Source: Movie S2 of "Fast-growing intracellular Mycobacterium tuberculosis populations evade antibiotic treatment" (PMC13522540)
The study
The authors infect macrophages derived from human induced pluripotent stem cells with Mycobacterium tuberculosis (Mtb) H37Rv, film them live by high-content confocal microscopy, track single macrophages, and measure the bacterial load inside each, with or without antibiotics.

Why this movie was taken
It shows example tracked cells used for measuring growth. Macrophages express EGFP (green); Mtb expresses E2-Crimson (shown magenta). Three rows show three different macrophages; each heading is the authors' printed category. Left: cropped image, with a yellow outline around the tracked cell, its ID, the clock and the Mtb area (µm²), i.e. thresholded fluorescence area within the cell. Right: plot of Mtb area against time, with raw data, a smoothed (LOWESS) curve and dotted lines for doubling points; y-axis ranges differ. Clock runs 0 to 74 h, starting about 24 h after infection; frames appear to be about 1 h apart. Scale bars 20 µm. The treatment and bacterial strain of these particular cells are not stated for the movie.

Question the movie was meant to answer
How does the amount of Mtb inside each outlined macrophage change over time, if at all, and how do the three cells compare?

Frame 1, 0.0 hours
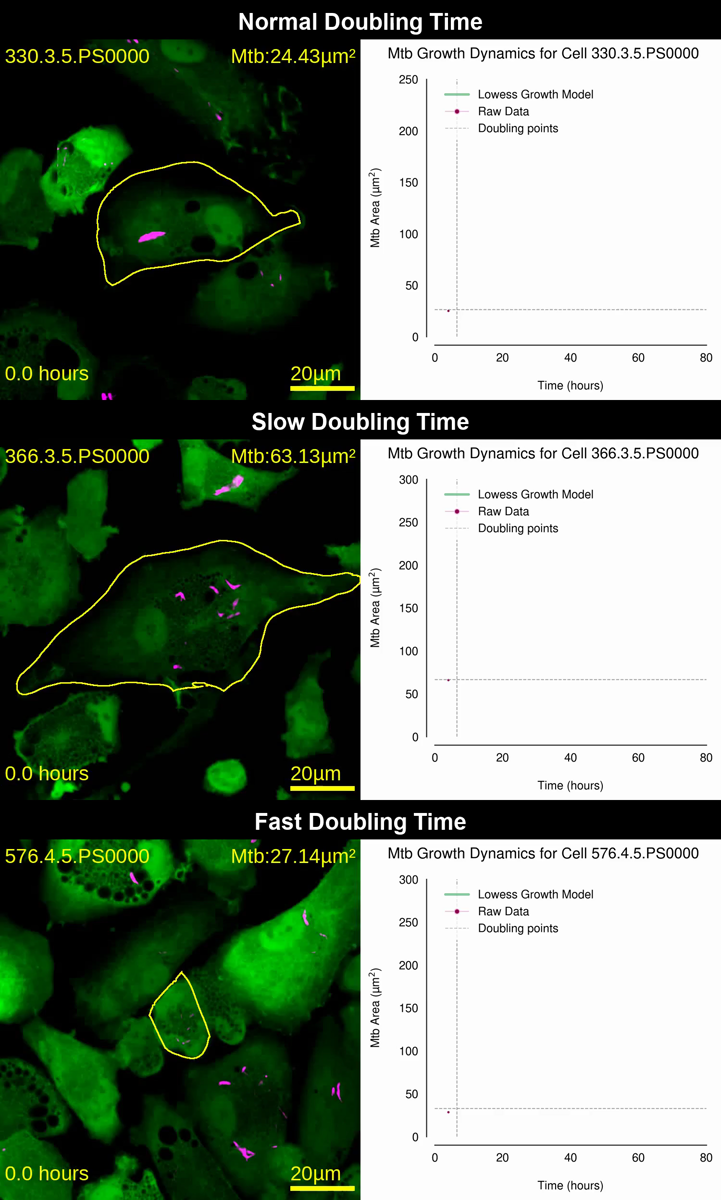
Each outlined human macrophage has already taken up Mtb and, about 24 h after infection, is the niche in which the bacilli must either grow or be held in check. In other work, macrophages enclose Mtb in phagosomes that they try to acidify and fuse with lysosomes, while virulent H37Rv blocks that maturation and can damage the membrane to reach the cytosol (PMC10159855), dividing roughly once a day when conditions allow. This movie cannot place the bacteria in either compartment, because only the macrophage's EGFP and the bacterial E2-Crimson are labelled. E2-Crimson area therefore stands in for bacterial load, and will underestimate it where bacilli stack into clumps.

The three hosts begin differently. The first macrophage holds one compact elongated bundle, probably several aligned bacilli (24 µm²). The second, large and widely spread, carries many separate rods and small groups (63 µm²). The third is small, with only thin, faint rods scattered through it (27 µm²). Those rods cover at most about 5 µm² of the picture, and the second host's about 35 µm², so the load is probably measured over more depth, or dimmer signal, than is shown. All three retain cytoplasmic EGFP, so their membranes are probably intact. Neighbours range from heavily vacuolated to smooth, and from bacteria-free to well infected. A single timepoint says nothing yet about growth rate.

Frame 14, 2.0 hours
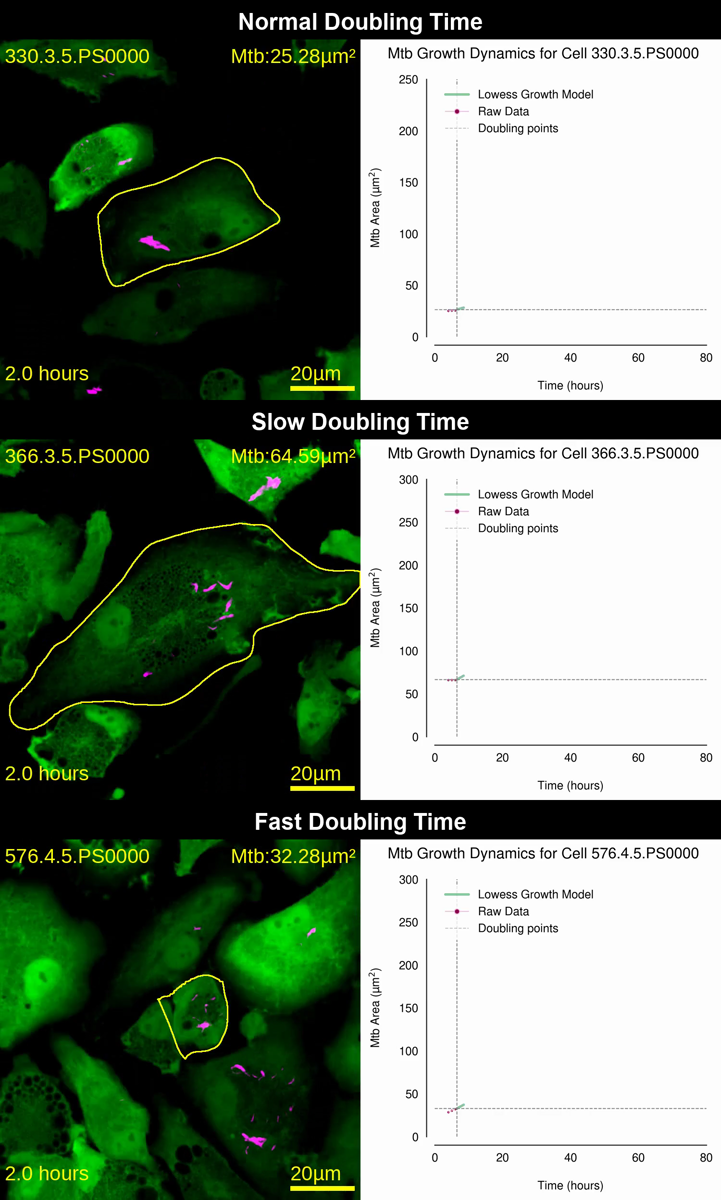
Over two hours the macrophages remodel much faster than their bacteria can multiply. The first macrophage draws in its narrow process, while the second partly contracts, with thick folds along one end, then spreads flat again. Both probably reflect the actin-driven migration of living cells. The second also shows many small vacuoles around its bacilli, but these could be endosomes, lysosomes or lipid droplets.

At about one division a day, Mtb would gain only some 6% in this time. The first cell's load dips and recovers (24, 21, 25 µm²) and the second's rises and slips back (63, 67, 65 µm²), so neither shows measurable growth. The third rises steadily, from 27 to 32 µm², as its thin, faint rods give way to a brighter cluster. That pace would mean doubling in roughly eight hours, implausibly fast for Mtb, so bacilli moving into the focal plane or gathering together probably explain much of it. Uptake from outside is not excluded.

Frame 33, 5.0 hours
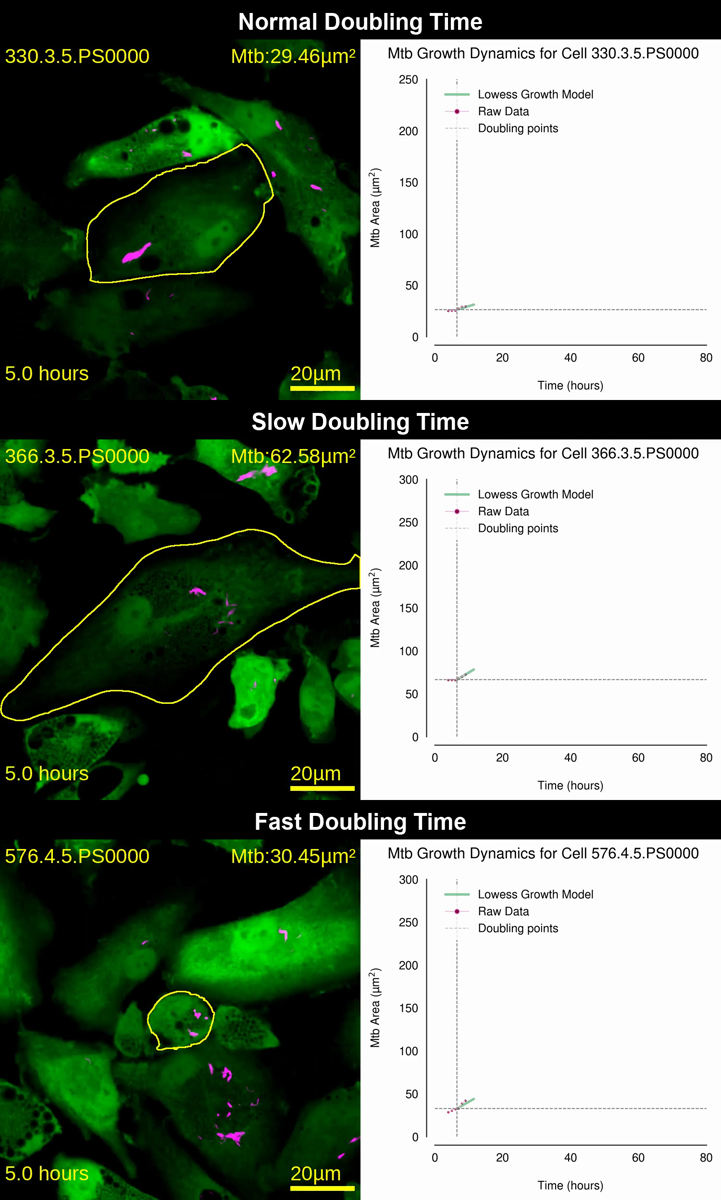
The macrophages keep moving, while their Mtb mostly change position rather than amount. In the first cell, one compact bundle swings round as the host shifts and an infected neighbour crawls up against it. Its load stays near 25 µm² until a late step to 29 µm², too recent to call growth. The second macrophage's load rises to 70 µm², then falls to 63 µm² as some rods dim and a solitary one is lost from view. Bacilli leaving the focal plane or overlapping explain this better than killing, which this label cannot test directly.

The third macrophage rounds up beside its neighbours. Its 0 µm² reading at 3 hours is a measurement failure, since bacilli remain plainly visible inside. Loads of 33 and 30 µm² follow, although the first of these outlines took in a neighbour. The early rise I called steady therefore has not continued in these readings, which favours bacterial rearrangement over rapid division. Its plotted curve already climbs to about 40 µm², but that curve is drawn several hours ahead of the clock and cannot describe this moment. No host yet shows a convincing difference in growth.

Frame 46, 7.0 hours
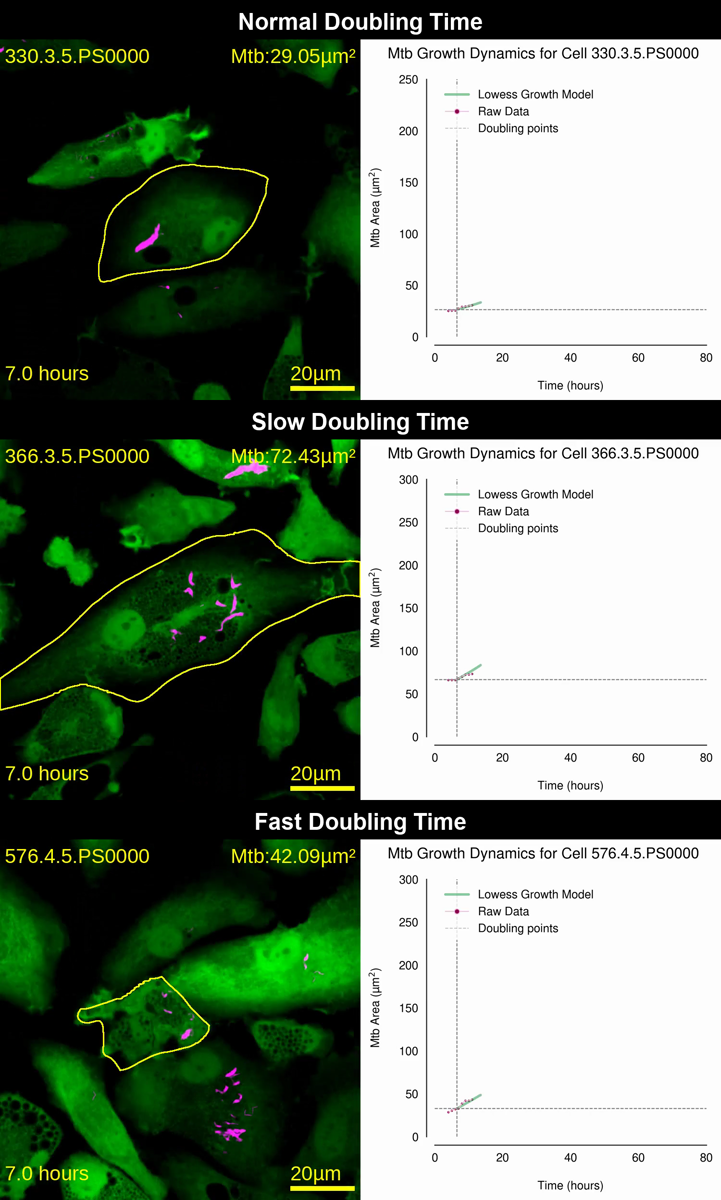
The second macrophage's apparent loss of bacteria reverses, which argues against killing. Its rods come back sharply as its nucleus and the vacuole-filled cytoplasm beside it also come into focus, and its load climbs through 68 to 72 µm². The 5-hour dip was therefore probably bacilli lying outside the focal plane. Part of the present rise must be recovery of that hidden signal, so it cannot be read as growth over two hours.

The first macrophage keeps its single bundle and stays at 27–29 µm², up from 24 µm² at the start. That gain would fit roughly daily doubling, but it is still small against measurement scatter.

The third macrophage reaches 39 µm² while still rounded, then 42 µm². Its sudden enlargement at 7 hours is not spreading: the outline doubles in area because it takes in the vacuolated neighbour pressed against it, which shows no bacilli in this plane. The load therefore still belongs mainly to the tracked host, though bacilli shifting within it could explain much of the first step. Its net rise since the start implies doubling in about 11 hours, still too fast for division alone.

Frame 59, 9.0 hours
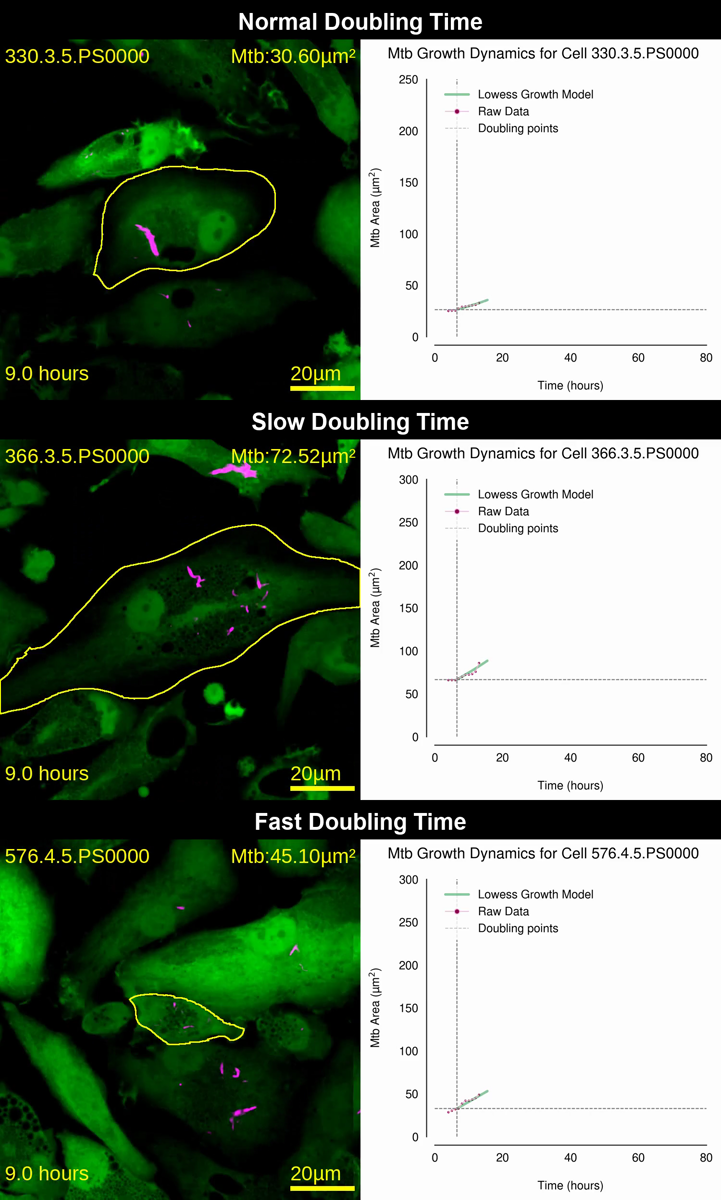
Two of the three macrophages now look as if they are permitting bacterial multiplication, though the evidence is still thin. The first macrophage's load rises from 29 to 30.6 µm², continuing a climb since the start that fits doubling in about 28 hours. Its bundle stays intact and swings round while the host puts out and withdraws a short process, so host movement probably turns it. The third host is a small rounded cell at 8 hours, separate again from the neighbour caught in its outline, and then elongates; reversible shape change of this kind argues against death. Its load rises from 42 to 45 µm², equivalent to doubling in about 20 hours, a more plausible pace for Mtb than the earlier jump. The second host's load is flat at 72–73 µm².

Visible rods thin out in the second and third hosts without any fall in load: the second host's visible bacteria roughly halve. The reading therefore probably draws on other focal planes or smoothing, and my focal-plane explanation for the second host's 5-hour dip is less secure.

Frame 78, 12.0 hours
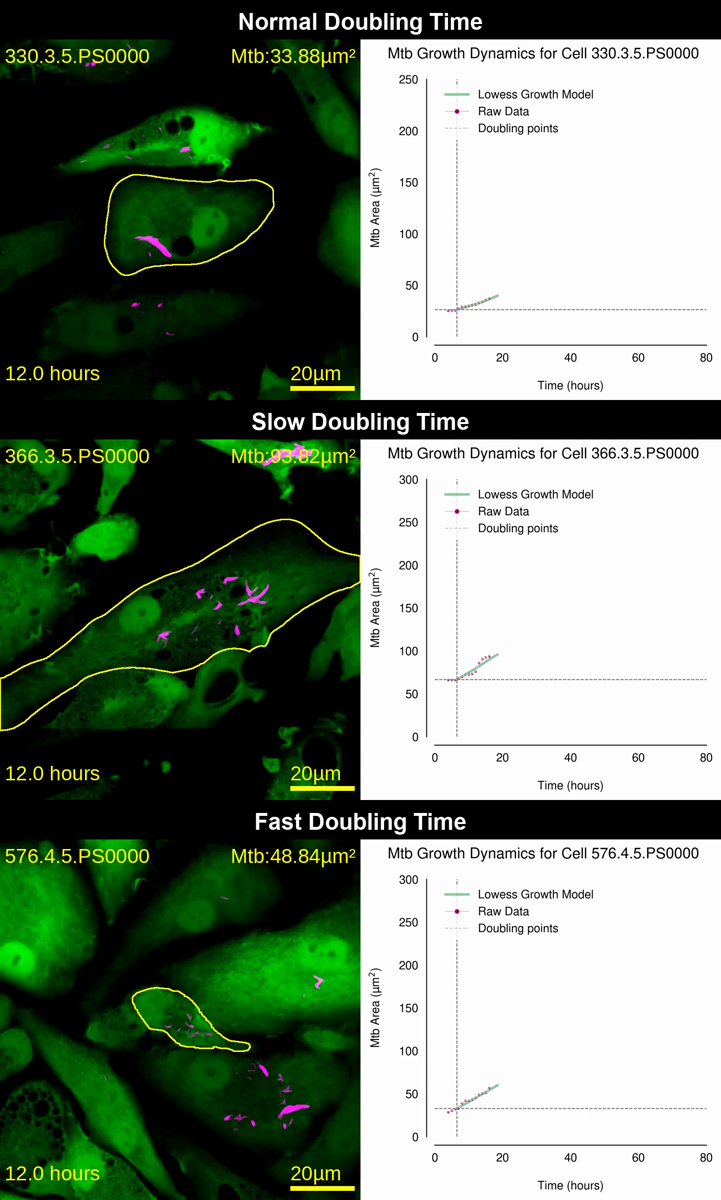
The first macrophage still looks like a host in which Mtb is slowly multiplying. Its load rises at every step, from 30.6 to 33.9 µm², and its climb since the start now fits doubling in about 25 hours. The bacilli stay together in one bundle beside the nucleus and vacuole, probably because daughter cells remain attached after division.

The second host's load jumps from 76 to 90 µm² between 10 and 11 hours, then reaches about 94 µm². No Mtb divides fast enough for that hour's 19% gain. Many rods return to view across its vacuolated cytoplasm at the same time, so bacilli probably separated or became easier to detect, adding to any real growth.

The third host's 0 µm² at 10 hours is another tracking failure, with rods still visible. Its 51 µm² came from an outline that took in a neighbour, so 45 to 49 µm² is safer, equivalent to doubling in about 26 hours. Growth in these hosts does not yet separate into the printed categories.

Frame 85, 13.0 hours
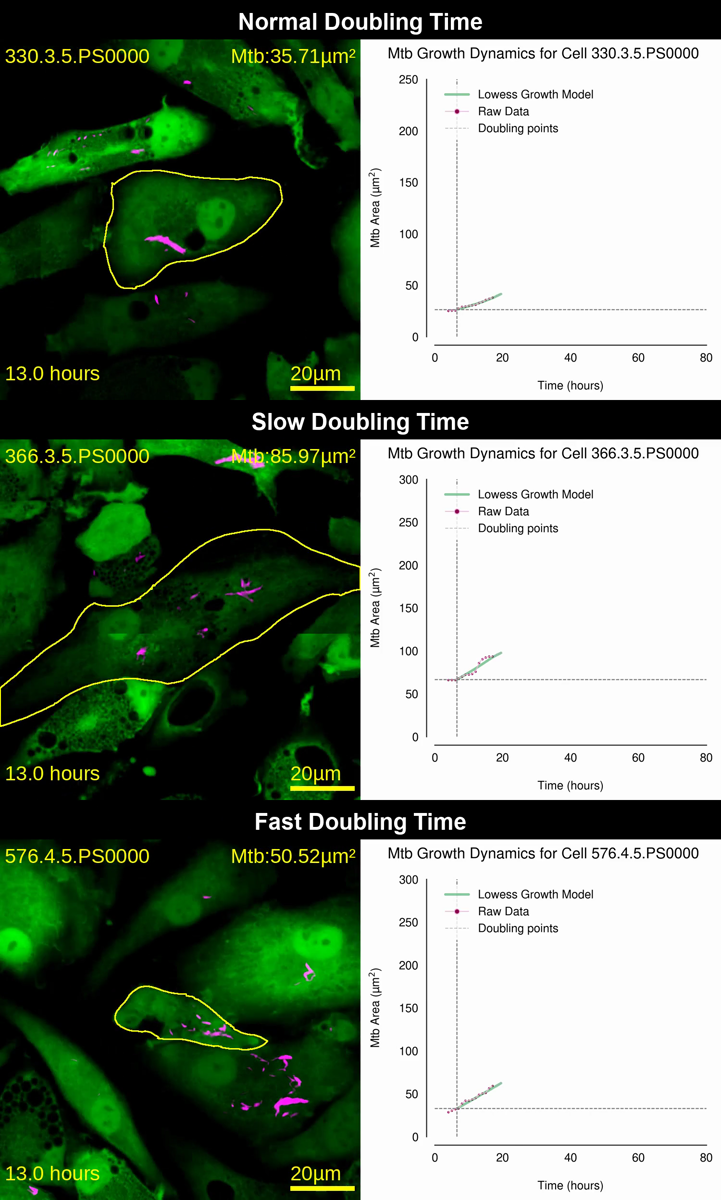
The second macrophage loses apparent bacterial load (94 to 86 µm²), probably because some bacilli have moved out of the sampled plane rather than been killed. Its nucleus blurs and its rods dim or disappear together, a link that partly restores the focal explanation I had called less secure; an image seam cuts across the nucleus in the same frame, so part of the cell was also captured differently. Death of a few bacilli cannot be excluded, since E2-Crimson does not report viability. Even so, the load stays well above its starting 63 µm², so some net growth remains likely.

The first macrophage pushes out a broad lobe toward a neighbour, while its bundle stays beside the vacuole and nucleus. Its load rises to 35.7 µm², and its gain since the start now fits doubling in about 24 hours.

The third host lengthens alongside its infected neighbour and its rods become more distinct. Its load reaches only 50.5 µm², so its pace since 9 hours is near 24 hours per doubling, not yet clearly faster than the first host's.

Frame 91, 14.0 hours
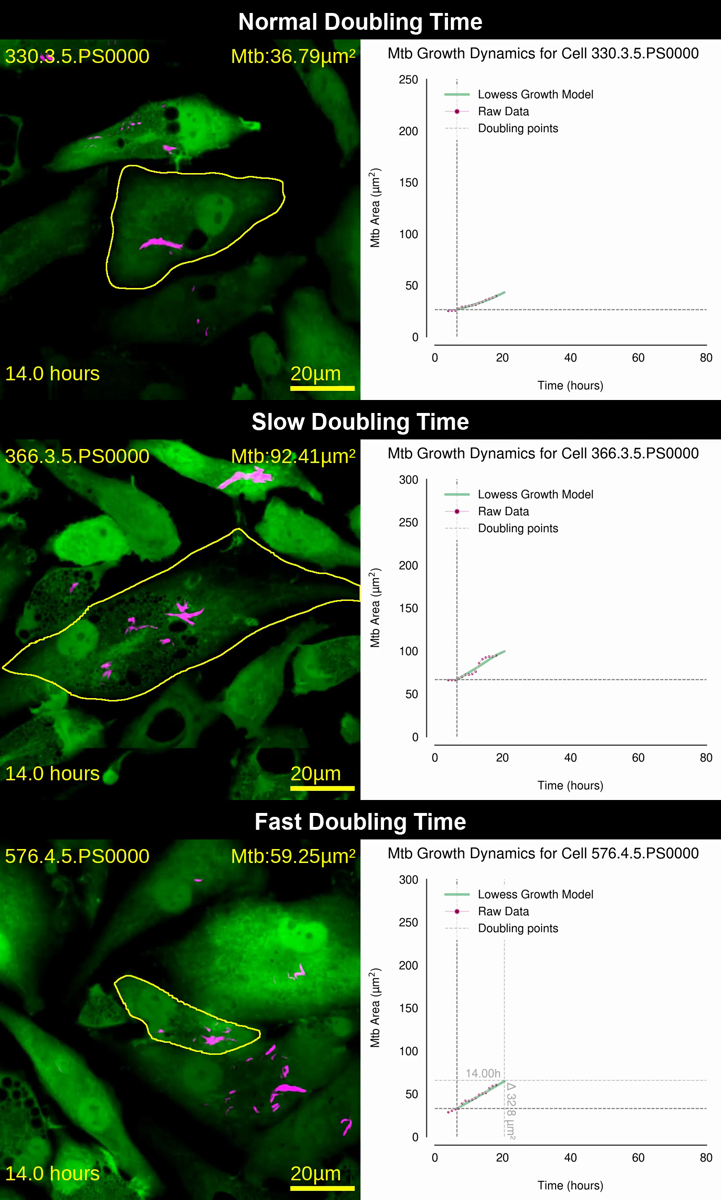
The third macrophage is now the first in which measured Mtb has doubled: 59.3 µm² is 2.2 times its starting 27 µm², which revises my view an hour ago that its pace was not clearly faster. The plot marks a 14-hour doubling interval (+32.8 µm²), but that interval ends near 20 hours on its own axis, which runs ahead of the clock, so it does not date this moment. The true rate is probably slower than the readings suggest, because part of the early rise was too fast for division. The same is true of the latest step, 50.5 to 59.3 µm² in one hour, as its rods form a brighter cluster within an intact, EGFP-filled cell.

The second macrophage's load rebounds from 86 to 92 µm² as its nucleus, vacuole-rich cytoplasm and several rod clusters sharpen together. This favours focus over killing for the previous dip. Its gain since the start fits doubling in about 25 hours, barely slower than the first macrophage's 24 hours (now 36.8 µm²), whose bacilli remain bundled. Any slow growth in the second host has therefore yet to appear.

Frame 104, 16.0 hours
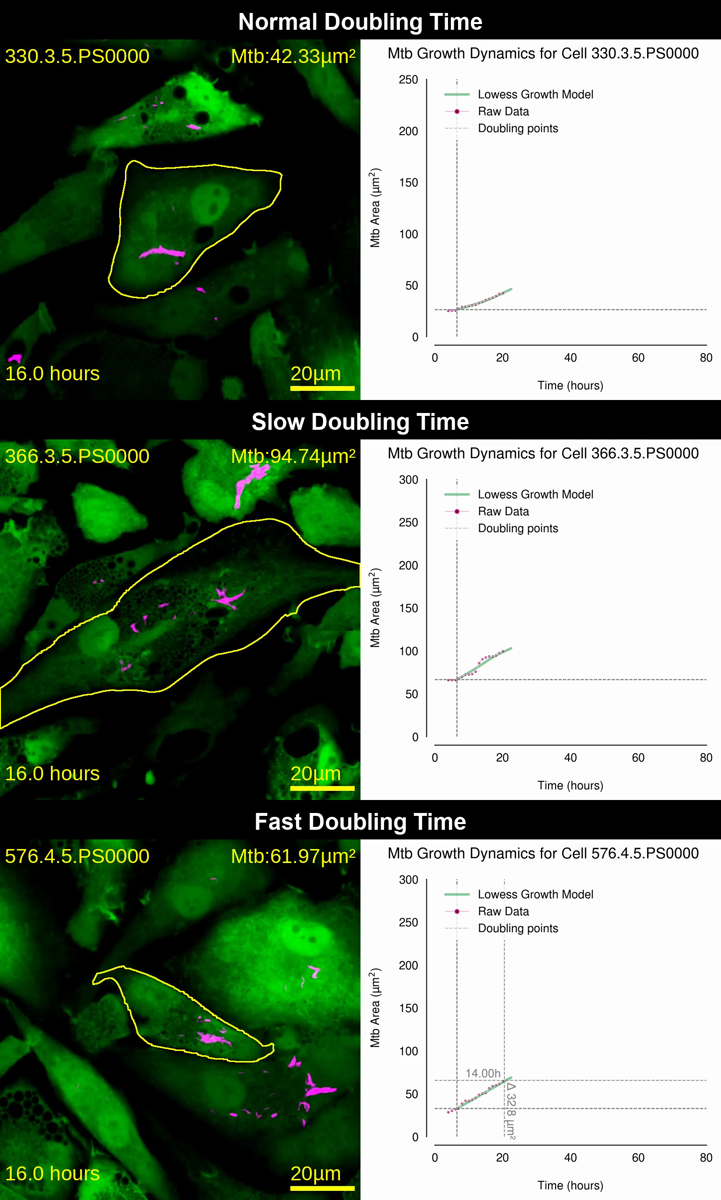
The three macrophages now begin to differ in how much bacterial growth they appear to permit, and slow growth in the second host, which I said had yet to appear, may be emerging. Its load creeps from 92.4 to 94.7 µm², hardly above its 12-hour value of about 94 µm². Meanwhile it stretches a long pole away from its bacilli, which stay among the vacuoles beside the nucleus. A host this motile is clearly alive, but whether it restrains division or earlier jumps inflated its load is unresolved.

The first macrophage barely changes shape and its bundle stays put, yet its load rises from 36.8 through 37.9 to 42.3 µm². The last step, 12% in an hour, is too fast for division alone, and the visible bundle does not enlarge with it, so measurement scatter is the likelier source. Its overall gain now fits doubling in about 20 hours.

The third host shortens, then extends a thin process, as its load dips to 56.5 and reaches 62.0 µm². Regrouping bacilli probably explain the dip better than killing.

